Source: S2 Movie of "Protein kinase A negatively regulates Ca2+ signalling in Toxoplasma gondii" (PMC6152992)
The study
The authors made a Toxoplasma line in which the cAMP-dependent kinase PKAc1 can be depleted by adding anhydrotetracycline (ATc), and compare it with its parental line to test what the kinase does when tachyzoites, the motile form of this intracellular parasite, meet host cells.

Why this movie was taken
It is a control. The parasites are the parental strain (Δku80/TATi), whose PKAc1 gene is not under ATc control, treated with ATc (1 µg/mL overnight in the methods). Tachyzoites were spun onto human foreskin fibroblasts and filmed live. Single transmitted-light panel in greyscale, with no fluorescent marker. The caption says a white arrowhead points to tachyzoites of interest; it is not visible in the first or last frame. The printed clock (min:s) runs from -00:30 to 05:09 over 114 frames, about 3 s apart on average; the event used as time zero is not stated. No scale bar is visible in those two frames.

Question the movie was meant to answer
How do ATc-treated parental tachyzoites behave around host cells over several minutes, and does the host cell change?

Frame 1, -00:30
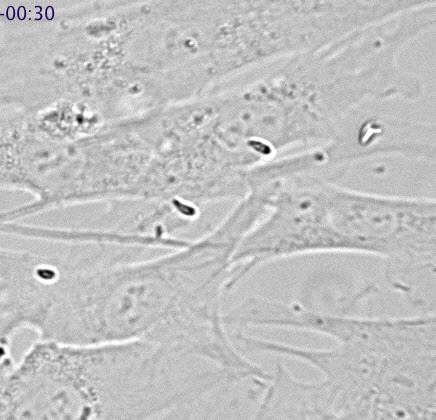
Two cell types meet here: spread human fibroblasts, and tachyzoites of Toxoplasma, which must enter a host cell to replicate. From other work, an extracellular tachyzoite raises cGMP and calcium, secretes micronemal adhesins and glides on an actin-myosin motor beneath its plasma membrane. To invade, it squeezes through a tight junction with the host membrane, usually in under a minute, wraps itself in a parasitophorous vacuole and then stops moving. cAMP signalling through PKAc1 is a candidate for controlling such switches. Because ATc cannot deplete PKAc1 in this parental line, the movie tests whether the drug itself alters parasite behaviour or harms the host.

At this point the fibroblasts look healthy: they remain flat and extended, with smooth edges, nuclei containing distinct nucleoli, and granular cytoplasm around them. Several compact, elongated tachyzoites lie on or beside them, strongly refractile with bright halos, which suggests they are still extracellular, though transmitted light alone cannot prove it. The one in the close-up, over thin, sparsely granular cytoplasm, has a bright core and weaker halo; it probably sits at a different focal height, and could be more than one parasite. A single frame cannot show whether any is gliding, attached or already inside.

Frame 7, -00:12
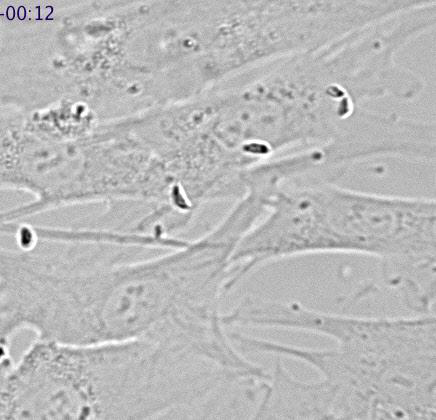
The tachyzoites are mobile but still outside cells: none shows the waist-like constriction of a parasite squeezing through the junction. The one beside the thin fibroblast process hardly moves at first, then travels about two body lengths and crosses onto the process, its body turning from lengthwise to crosswise. Its long axis often points away from its path, so drift with rotation is likelier than gliding. Another, lying at the fibroblast margin, pivots and shifts less than a body length while showing a curved profile, probably tethered by adhesins while its motor turns it. The one near the neighbouring nucleus only tilts slightly.

The ambiguous parasite proves to be two, joined at one end. The pair opens, turns and moves together while its contrast passes from bright through grey to dark, as if settling toward the monolayer; they may be siblings still attached posteriorly. In these 18 s it covers about the same distance, in nearly the same direction, as the parasite heading for the process, although the two are far apart and one is still sinking. Flow in the medium explains that match better than independent gliding. The fibroblasts keep their outlines and nuclei, with no visible harm from ATc or contact.

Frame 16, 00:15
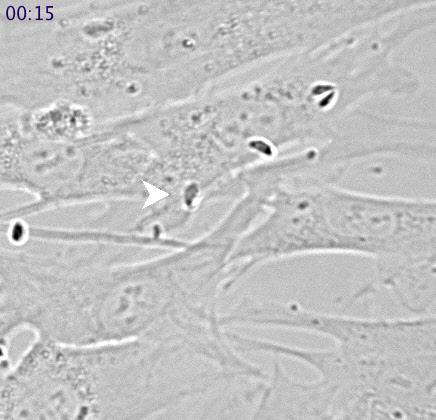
The marked tachyzoite at the fibroblast margin is invading. Having lain across the margin, it first swings to lie roughly along it by 00:00, then turns its leading end inward toward the granular cytoplasm. A small pale bulb shows at its front by 00:03, and by 00:06 a waist clearly separates it from a larger dark rear. By 00:12 most of the body lies ahead of the waist, leaving a small dark rear. By 00:15 entry is nearly complete, about 15 s after the clock's zero, which probably marks the start of penetration.

The constriction passing backward along the body fits a moving junction, built in other work from parasite AMA1 and host-inserted RON proteins, through which the motor pulls the parasite. Each part turns grey and loses its bright halo as it passes the waist, as expected once host cytoplasm and vacuole membrane surround it.

The tachyzoite near the nucleus bends and tilts, and the joined pair moves together over the host, but neither shows a waist. The invaded fibroblast keeps its shape, so ATc has not blocked entry here.

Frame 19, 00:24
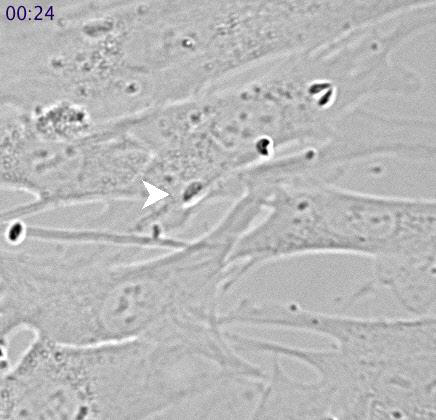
The marked tachyzoite finishes entering and then comes to rest. By 00:18 the waist and small dark rear are gone, leaving a smooth, greyer oval with internal texture, so penetration took roughly 15-18 s if clock zero marks its start. Closure of the vacuole behind it is likely but cannot be resolved here. As entry ends, the parasite swings from crosswise to nearly parallel with the fibroblast margin, mostly by 00:18, then hardly moves. Its motor may deliver a last turn, which in other work helps pinch the vacuole from the host membrane, or the taut host edge may push it into line. Its bright rim persists only on the outer side, where the thin host margin bulges around it.

The tachyzoite near the nucleus stays crescent-shaped until 00:21, then within 3 s becomes a compact, notched body. It has probably flexed sharply or tipped on end, as motile extracellular parasites do. The joined pair stays outside, and the invaded fibroblast shows no collapse.

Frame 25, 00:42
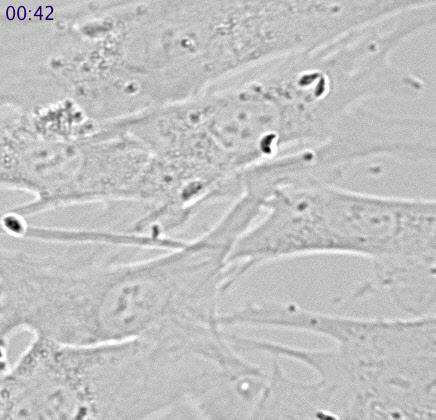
The newly internalised tachyzoite has switched from motile to resting. Over these 18 s it keeps its place, its alignment with the fibroblast margin and its greyer texture, and the host margin still bulges around it. Motility has stopped, probably because the calcium and cGMP signals driving secretion and the motor have fallen. PKAc1 could help turn them down, but this control cannot test that.

The extracellular parasites remain active, so the rest is specific to the one inside. The tachyzoite near the nucleus alternates between compact and crescent shapes almost in place, which favours repeated flexing or rocking on a tether over a single tipping event. The one at the end of the thin process rotates by roughly a quarter turn, with a brief reversal, but barely advances. The joined pair shifts slightly and changes its angle.

The invaded fibroblast keeps its nucleus and outline. A refractile granular clump over its neighbour reshapes, but its identity is unclear, so it is not evidence of host damage.

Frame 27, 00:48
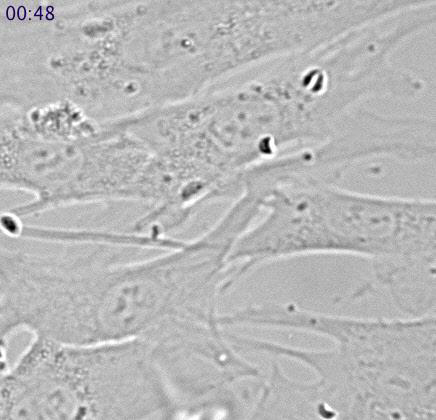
The internalised tachyzoite remains at rest, while those outside keep flexing and pivoting. Its position, grey texture and the bulged host margin are unchanged, extending its quiet period to about 30 s after entry.

The joined pair closes like a hinge: its wide V narrows by 00:45, and by 00:48 the bodies lie almost side by side, still meeting at one end. This supports a physical link, perhaps the posterior connection left by incomplete division, with each parasite's own bending or motor probably changing the angle. Rotation in depth could exaggerate the closing.

The tachyzoite near the nucleus stays compact and notched, shifting only slightly, so it is probably still tethered. Another at the lower edge of the field comes further into view and curls from a flatter profile into a crescent. The one beyond the thin process slips outward by a fraction of a body length, too little to distinguish gliding from drift. None shows an invasion waist, and the fibroblasts keep their shape.

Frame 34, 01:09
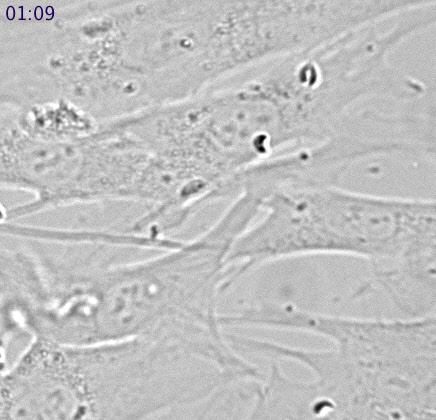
The resident tachyzoite stays quiescent, now about 50 s after entry: it keeps its alignment and grey texture, and the host margin still bulges around it, consistent with a sustained shutdown of motility.

Outside, adhesion seems to separate parasites that hold their place from material carried by the medium. An out-of-focus refractile cluster and a bright particle cross above the fibroblasts in roughly the same direction, the cluster faster, which fits flow at different heights rather than gliding or host blebbing. The tachyzoite beyond the thin process slips the same way and is nearly out of view, favouring weak attachment and drift, though gliding remains possible.

The lower tachyzoite turns its crescent through about a quarter turn by 01:00 while staying nearly in place, probably motor-driven pivoting on adhesins. The one near the nucleus keeps flexing. The joined pair stays folded and rotates more upright, still linked at one end. None shows an invasion waist, and the fibroblasts retain their outlines and nuclei.

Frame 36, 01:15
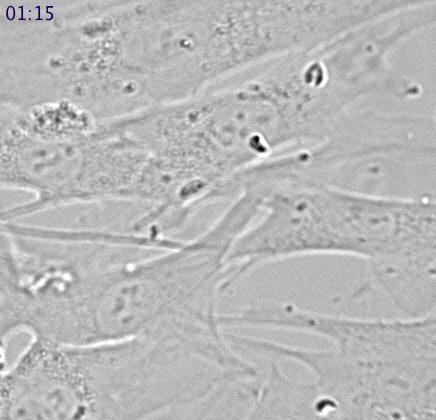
The resident tachyzoite remains quiescent about a minute after entry: it keeps its alignment, grey texture and the bulged host margin, so nothing suggests that its motility program has restarted.

The extracellular parasites still change posture without travelling far. The tachyzoite near the nucleus tilts, its lower end swinging outward, which fits continued motor-driven rocking on a tether. The joined pair slides a fraction of a body length and reopens slightly into a narrow inverted V, so the hinge is reversible and one end stays linked. The lower crescent barely moves. The tachyzoite beyond the thin process has left view by 01:15, so drift and gliding cannot be separated.

The refractile cluster and bright particle now move in parallel at nearly equal speed, and the cluster keeps its shape. That strengthens passive transport in the medium. The fibroblast beneath retains its nucleus and edges, further evidence against blebbing. No new invasion waist appears.

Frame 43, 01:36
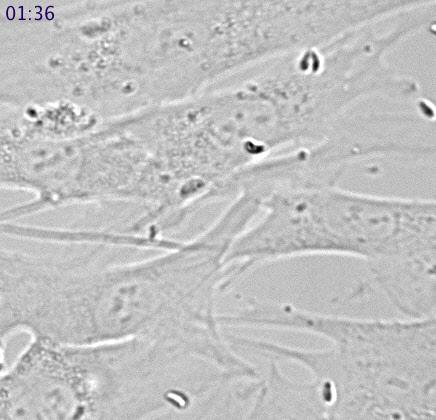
The resident tachyzoite remains quiescent about 80 s after entry, with unchanged alignment, texture and bulged host margin, so its shutdown is lasting.

Outside, motility continues. The lower tachyzoite swings from an arched crescent to oblique by 01:24, then stands upright and straighter by 01:30, almost in place. The one near the nucleus switches repeatedly between compact and crescent forms and ends turned crosswise. These changes fit motor-driven flexing and pivoting on adhesins. The joined pair opens at 01:24 and closes again by 01:36, its hinge still intact.

More parasites reach the monolayer. One at the field's edge pivots as it edges into view, while a bright-cored one below travels over a body length, roughly with the drifting particles, so it is probably not firmly attached. A dark rounded body appears at the edge of the granular clump at 01:24. The clump has shown similar bodies at its edges before, so this is probably part of it rather than a newly settled tachyzoite.

The refractile cluster has left, and the fibroblasts beneath keep their outlines, confirming transport over them rather than blebbing. No new invasion waist is visible.

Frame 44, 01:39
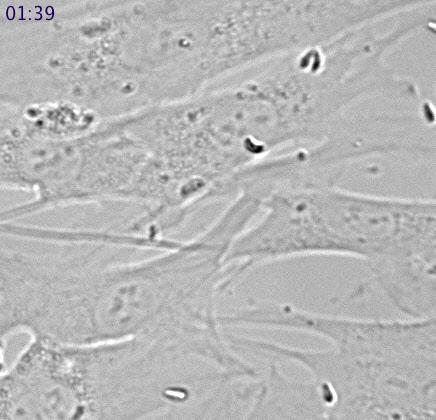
The resident tachyzoite stays quiescent, about 85 s after entry, holding its place, alignment and grey texture against the bulged host margin.

Outside, parasites keep changing posture within 3 s while barely travelling. The one near the nucleus switches from its compact, notched shape back to a smooth crescent, and the lower one tilts from upright to slightly oblique, consistent with continued motor-driven flexing on a tether. The bright-cored newcomer turns nearly crosswise but shifts only a fraction of a body length. This pause weakens the idea that it is simply drifting; it may have caught on the host surface, though slow flow could also rotate it. The joined pair keeps its hinge.

The dark rounded body beside the granular clump now has lower contrast and lies within the clump's outline, as expected if it belongs to that clump.

The fibroblasts keep their nuclei and edges, and no new invasion waist appears.

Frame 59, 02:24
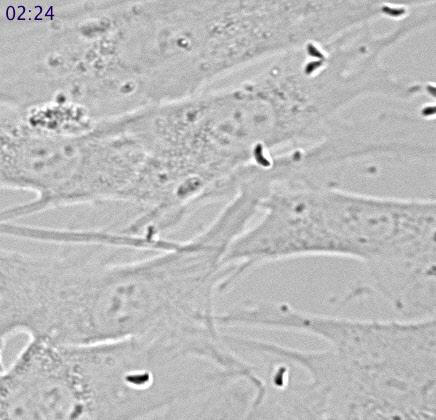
The resident tachyzoite stays quiescent about 2 min after entry, keeping its place, alignment and grey texture while parasites outside keep turning.

Those outside now differ in attachment. The one near the nucleus lies nearly flat, then swings upright by 02:18 with little displacement, consistent with motor-driven pivoting on a tether. The joined pair opens from a narrow V and turns about a quarter circle, still linked at one end. The lower tachyzoite, which I called tethered, travels roughly two body lengths, and the bright-cored newcomer more than one, both in the same general direction as a faster floating particle. Their pace is slow for gliding, so weak adhesion with near-surface drift is likelier, though gliding remains possible.

The newcomer tumbles and turns dark with a halo, probably settling toward the monolayer. Another parasite enters beyond the joined pair and later rotates almost in place, perhaps attaching.

No new invasion waist appears, and the fibroblasts keep their nuclei and outlines.

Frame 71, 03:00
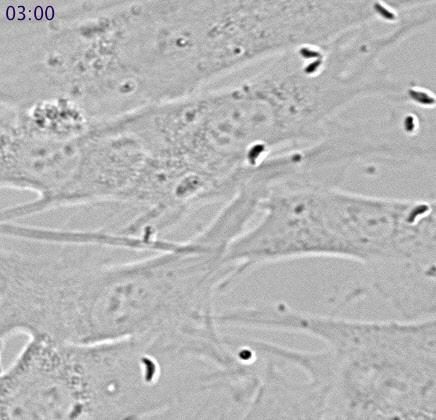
The resident tachyzoite stays quiescent some 2 min 40 s after entry while the extracellular parasites keep turning, but the host edge beside it is changing. The bright rim where the margin bulges around it has faded to about two thirds of its strength just after entry, mostly since 02:24. The parasite near the nucleus keeps its full halo, so focus does not explain this; the host edge is probably flattening over the vacuole.

The tachyzoite near the nucleus swings steadily through upright to the opposite tilt and ends compact, consistent with continued pivoting on a tether. The joined pair narrows and reopens without losing its hinge. At the far edge, two tachyzoites that converge at 02:30 then separate, so they probably only passed close together. Another arrives below them by 02:36, advances onto the fibroblast and arches into a crescent.

The two lower parasites now differ. One turns from flat to upright and creeps against the course of an out-of-focus particle, so flow alone does not explain it and some motor activity is likely. The other travels about two body lengths roughly with that particle and appears round at 03:00, probably standing on end; drift and gliding remain open for it.

No new invasion waist appears, and the fibroblasts keep their edges and nuclei.

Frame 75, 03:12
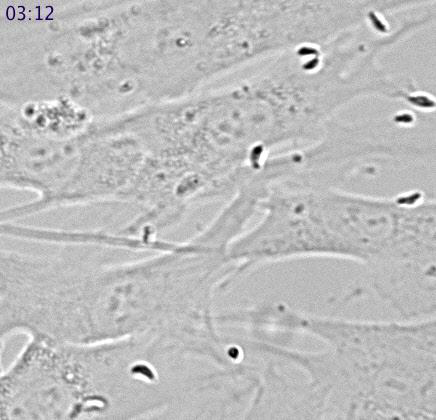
Extracellular parasites keep working their motors while the resident stays quiescent, now almost 3 min after entry, with no change in place or texture. The joined pair shows the hinge best: it opens steadily from a narrow to a wide V by 03:09, then folds back to a narrow V within 3 s. Slow opening and abrupt closing suggest the two bodies bend or push against a shared posterior link, though rotation in depth could contribute.

The tachyzoite that had arched over the fibroblast straightens by 03:06 and moves a little over half a body length to lie along that cell's margin. Its outline becomes slightly notched, but the halo persists and no constriction travels along it, so I read this as flexing while exploring the edge, not entry.

The lower crescent turns from upright to crosswise. The round one keeps creeping, and a bright-cored newcomer advances in the same direction as an out-of-focus particle but more slowly, consistent with drift slowed near the surface. The fibroblasts remain spread, although a dark body again protrudes from the unidentified clump.

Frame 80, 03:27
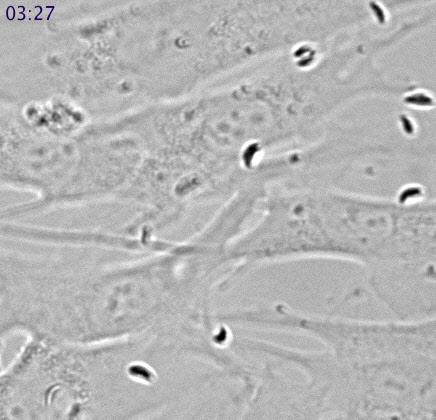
The extracellular parasites are still changing posture while the resident tachyzoite stays quiescent, a little over 3 min after entry. The bright rim of its host margin has fallen to about half its strength after entry, and since then the vacuole has moved about a sixth of a body length inward. The host edge is probably relaxing around a passive occupant.

The one beside the far fibroblast margin supports my earlier "not entry" reading: its notched outline smooths by 03:21 and arches into a crescent by 03:27, with its halo intact, so the notch was probably a flex. Its neighbour rotates steadily through about a quarter turn by 03:24, then tips partly back with little travel, as expected of a parasite pivoting on adhesins.

The joined pair folds nearly parallel by 03:15 and stays closed, rotating as one unit.

The round tachyzoite lengthens by 03:21 and then rights again, confirming it had been standing on end. It advances about a body length in the direction of a much faster out-of-focus particle, so slow drift remains as likely as gliding. The bright-cored newcomer slows over the granular fibroblast, turns upright and fades to a thin arc by 03:27. With no waist visible, tilting or a change of height explains this better than invasion.

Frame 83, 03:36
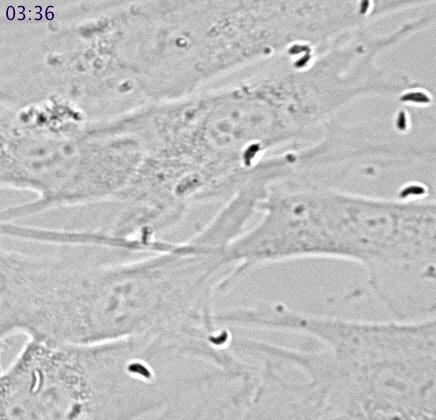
The extracellular tachyzoites sort further into anchored and carried parasites, while the resident stays quiescent about 3 min 20 s after entry. The joined pair, nearly parallel at 03:33, reopens into a V within 3 s, still meeting at one end. This time the opening is abrupt, which weakens my earlier slow-opening, fast-closing pattern. Bending by either body, or rotation in depth, could produce it.

The tachyzoite at the far fibroblast margin rocks oblique and back, ending as a shallow crescent along the edge with its halo intact, so it remains outside and is probably flexing on adhesins. The once-round parasite curls and swings crosswise with little travel.

The bright-cored newcomer regains its bright core by 03:30, supporting a reversible tilt or height change rather than invasion. It moves about a body length, parallel to a faster out-of-focus particle, favouring drift slowed near the surface. No waist appears, and the fibroblasts remain spread.

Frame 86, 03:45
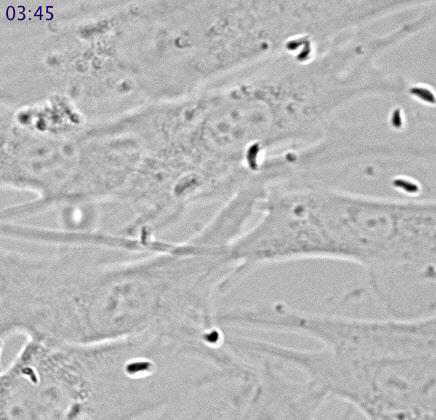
Anchored parasites keep working their motors while the resident tachyzoite stays quiescent, now about 3.5 min after entry. The one at the far fibroblast margin tips one way by 03:39, levels, then tips the other way by 03:45, shifting off the edge by a fraction of a body length. It straightens but keeps its halo, so it has probably loosened its hold rather than begun entry. Above it, another tilts and edges outward against the course of a bright floating particle, so flow alone does not explain its movement.

The tachyzoite near the nucleus relaxes from notched to a smooth crescent, and the once-round one shortens again, probably standing on end. The joined pair holds its V.

The bright-cored newcomer almost stops over the granular fibroblast and turns dark by 03:45. It has probably settled toward the monolayer and may be attaching, although rotation could also change its contrast. No waist appears, and the fibroblasts remain spread.

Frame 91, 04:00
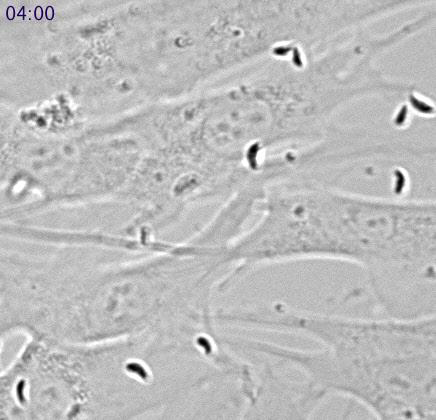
Extracellular tachyzoites keep flexing and pivoting while the resident stays quiescent, about 3 min 45 s after entry. The one near the far fibroblast margin rocks until 03:51, then swings upright within 3 s and holds there with little net travel. This sudden turn fits motor torque against a small adhesive contact, so I was probably too quick to call its hold loosened. Its two neighbours converge until nearly touching, although contact is unproven.

The joined pair opens its hinge as one body swings away, keeping one end linked. The once-round parasite tips into a crescent by 03:54, again consistent with having stood on end.

The newcomer over the granular fibroblast becomes a sharp, dark crescent and shifts across the course of a floating particle, supporting settling and some attachment rather than simple drift. The tachyzoite near the nucleus barely changes and keeps its halo, so its pause does not itself indicate entry. No waist appears, and the fibroblasts remain spread.

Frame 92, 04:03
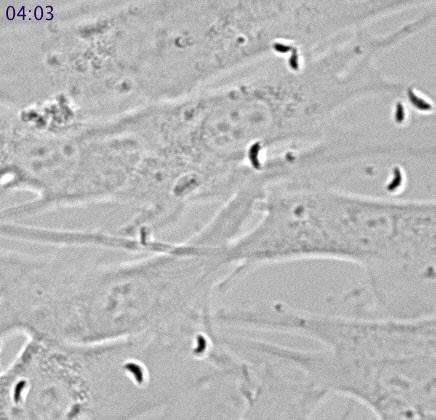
Motor torque is probably still turning the anchored extracellular tachyzoites, while the resident stays quiescent, about 3 min 48 s after entry. The one near the far fibroblast margin breaks its brief upright pause: its lower end swings inward and its body looks more sharply bent, though its centre barely moves. It may be flexing, but a tachyzoite's microtubule-supported body is naturally curved, so rolling about its long axis could also expose more of the bend. Its halo persists, so it is still outside.

The smaller of its two neighbours turns upright and the gap between them widens, so their near-contact was not a lasting attachment. The joined pair turns by roughly 20° with its V almost unchanged, moving as one unit this time rather than hinging.

The two lower parasites rotate toward upright almost in place, which fits pivoting on adhesins. No waist appears, and the fibroblasts keep their edges and nuclei.

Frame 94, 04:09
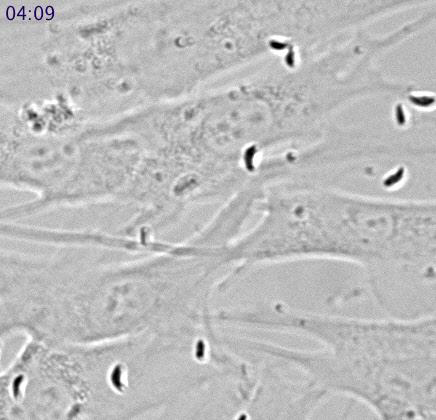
Attachment, not just motility, now seems to set how far each extracellular tachyzoite travels, while the resident stays quiescent nearly 4 min after entry. The newcomer over the granular fibroblast swings from upright to a strongly tilted arch by 04:06, then back by 04:09, its centre moving by about a third of a body length. Such a reversal favours motor-driven rocking on a small or loose adhesive contact over passive drift alone, though eddies could add to it.

Its nearest extracellular neighbour turns through upright and shifts most of a body length by 04:06, then nearly stops. A small floating particle moves the same general way, so either a brief burst of gliding or a slip in weak flow would fit.

Near the far fibroblast margin, the sharply bent parasite straightens as it turns oblique, so its bend was transient, from flexing or rolling. The larger of its neighbours turns steadily toward crosswise. The joined pair shifts slightly with its hinge intact. Another parasite appears at the lower edge. No waist appears, and the fibroblasts remain spread.

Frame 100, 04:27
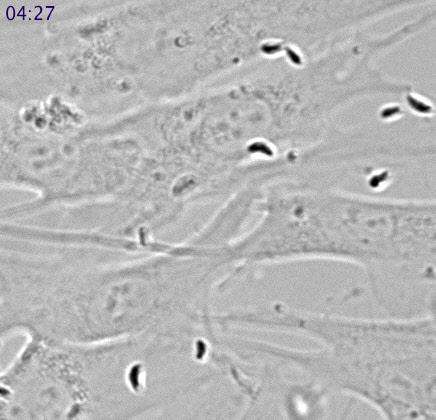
Motor-driven gliding now gets its best support, while the resident tachyzoite stays quiescent about 4 min 9 s after entry. The newcomer's neighbour on the lower monolayer completes a half-circle by 04:21, about one body length across. Its body lies along the path throughout, its concave side faces the centre, and its net shift runs against a drifting out-of-focus body. Neither drift nor swinging about one fixed end would keep the body along the arc. The circle runs counterclockwise as filmed, as circular gliding does in other work [PMC3906025]. Its curve then flips within 3 s, probably a roll about the long axis.

The newcomer over the granular fibroblast tips crosswise and slips nearly out of view in the flow direction, so its hold was loose or brief.

The tachyzoite near the nucleus curls tightly at 04:21, then lies crosswise by 04:24. The joined pair narrows, then opens widely by 04:27, its hinge intact. The parasite near the far fibroblast margin becomes notched from 04:24, but it keeps its halo and no constriction has travelled along it, so flexing remains likelier than entry. The fibroblasts remain spread.

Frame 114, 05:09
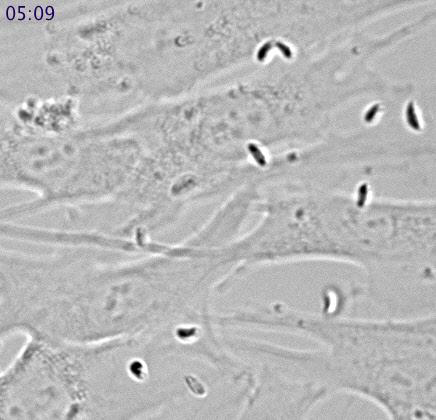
The control closes with the resident tachyzoite still quiescent, about 4 min 50 s after entry, and its host fibroblast still spread. One floating body shows settling directly: it slows over the lower monolayer, sharpens into a bright crescent by 04:54, then becomes a grey, nearly halo-free oval by 05:09. The joined pair and two newcomers passed through the same bright and grey stages before turning dark, so this is a tachyzoite-like body sinking through the focal plane, not an entry. Greyness alone cannot prove a parasite is inside; the resident's identification rests on its travelling waist and lasting arrest.

The parasite near the far fibroblast margin smooths its notch by 04:42, supporting flexing, then swings upright and moves onto the edge by 05:03. A shallow constriction reappears as it straddles the margin, but it does not progress, and the half over the host stays dark instead of greying as the invader's front did. Bending or attachment is likelier than entry, although the very start cannot be excluded.

The parasite that had circled rounds up from 04:45 and stays so, probably standing on end, a posture known from twirling in other work [PMC3906025]. The joined pair hinges repeatedly, once opening almost straight. One completed invasion and intact fibroblasts argue against ATc itself blocking entry or visibly damaging hosts over this interval.

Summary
*Toxoplasma* tachyzoites turn motility on to reach and enter a host cell, then off once inside. From other work, calcium and cGMP drive adhesin secretion and the actin-myosin motor, and PKAc1 helps suppress motility after invasion [PMC8809380]. At -00:30, refractile, apparently extracellular tachyzoites lie among spread fibroblasts. One swings to lie along a fibroblast margin by clock zero, then turns its front inward. A pale front bulb shows at 00:03, and a waist passes backward along the body until 00:15, as expected of a moving junction. It is in by 00:18, having lost most of its halo, turns nearly parallel to the margin and stops. Until 05:09, about 4 min 50 s, it only creeps inward by about a sixth of a body length as the host's bright edge beside it fades.

Parasites outside remain active: the one near the nucleus flexes and pivots, probably on adhesins, and the joined pair hinges repeatedly. One glides through a counterclockwise half-circle by 04:21, while others mostly drift with the medium. At 05:03-05:09 one straddles a far fibroblast margin with a shallow, unprogressing constriction, probably without entering. The fibroblasts keep their nuclei and spread shape.

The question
ATc-treated parental tachyzoites flex, pivot, very probably glide, and can invade, after which the one followed stays quiescent inside. The movie answers this partly. Entry is clear at 00:03-00:18, and 00:48, 02:24, 03:45 and 05:09 show the resident in an intact host, with no exit. Between frames it typically turns by about 1°, against 9-16° for parasites outside. The invaded fibroblast changes only locally: its margin bulges around the parasite, then its bright rim fades, without collapse or blebbing.

This is one well-resolved entry in one field, so rates and subtle drug effects cannot be judged. In the paper's untreated parental movie an entered parasite also stays grey and in place. In an ATc-treated PKAc1-knockdown movie the host cell contracts strongly within about 35 s of that movie's time zero; nothing similar happens here. Transmitted light does not report host membrane permeability, calcium or the vacuole, and this control cannot itself show what PKAc1 does.

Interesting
1. The invader swings nearly parallel to the margin as entry ends, then stops. In other work a final motor-driven twist helps seal the vacuole [PMC9181098], though host-edge tension could also turn it. The turn is clear; its cause is a guess. Test: image labelled RON proteins, host membrane and parasite calcium together, at higher speed.

2. The joined pair hinges at one end throughout without separating, even when opened almost straight at 04:51. It may be siblings retaining a posterior link: in other work basal poles stay joined by cytoplasmic bridges after division [PMC9613666]. Sticking is possible. The persistent joint is convincing, its nature uncertain. Test: photobleach cytosolic GFP in one body and look for refilling from the other, or use electron microscopy.

3. The bright rim of the host edge beside the resident fades to just over two fifths of its initial strength, mostly between 02:24 and 03:36, then levels off, while the halo of a nearby parasite does not fade. Focus is therefore an unlikely cause. The host edge may be relaxing and flattening over the vacuole, or the vacuole may sink deeper. The fading is clear; its cause is a guess. Test: follow host membrane and cortical actin labels in side view after entry.

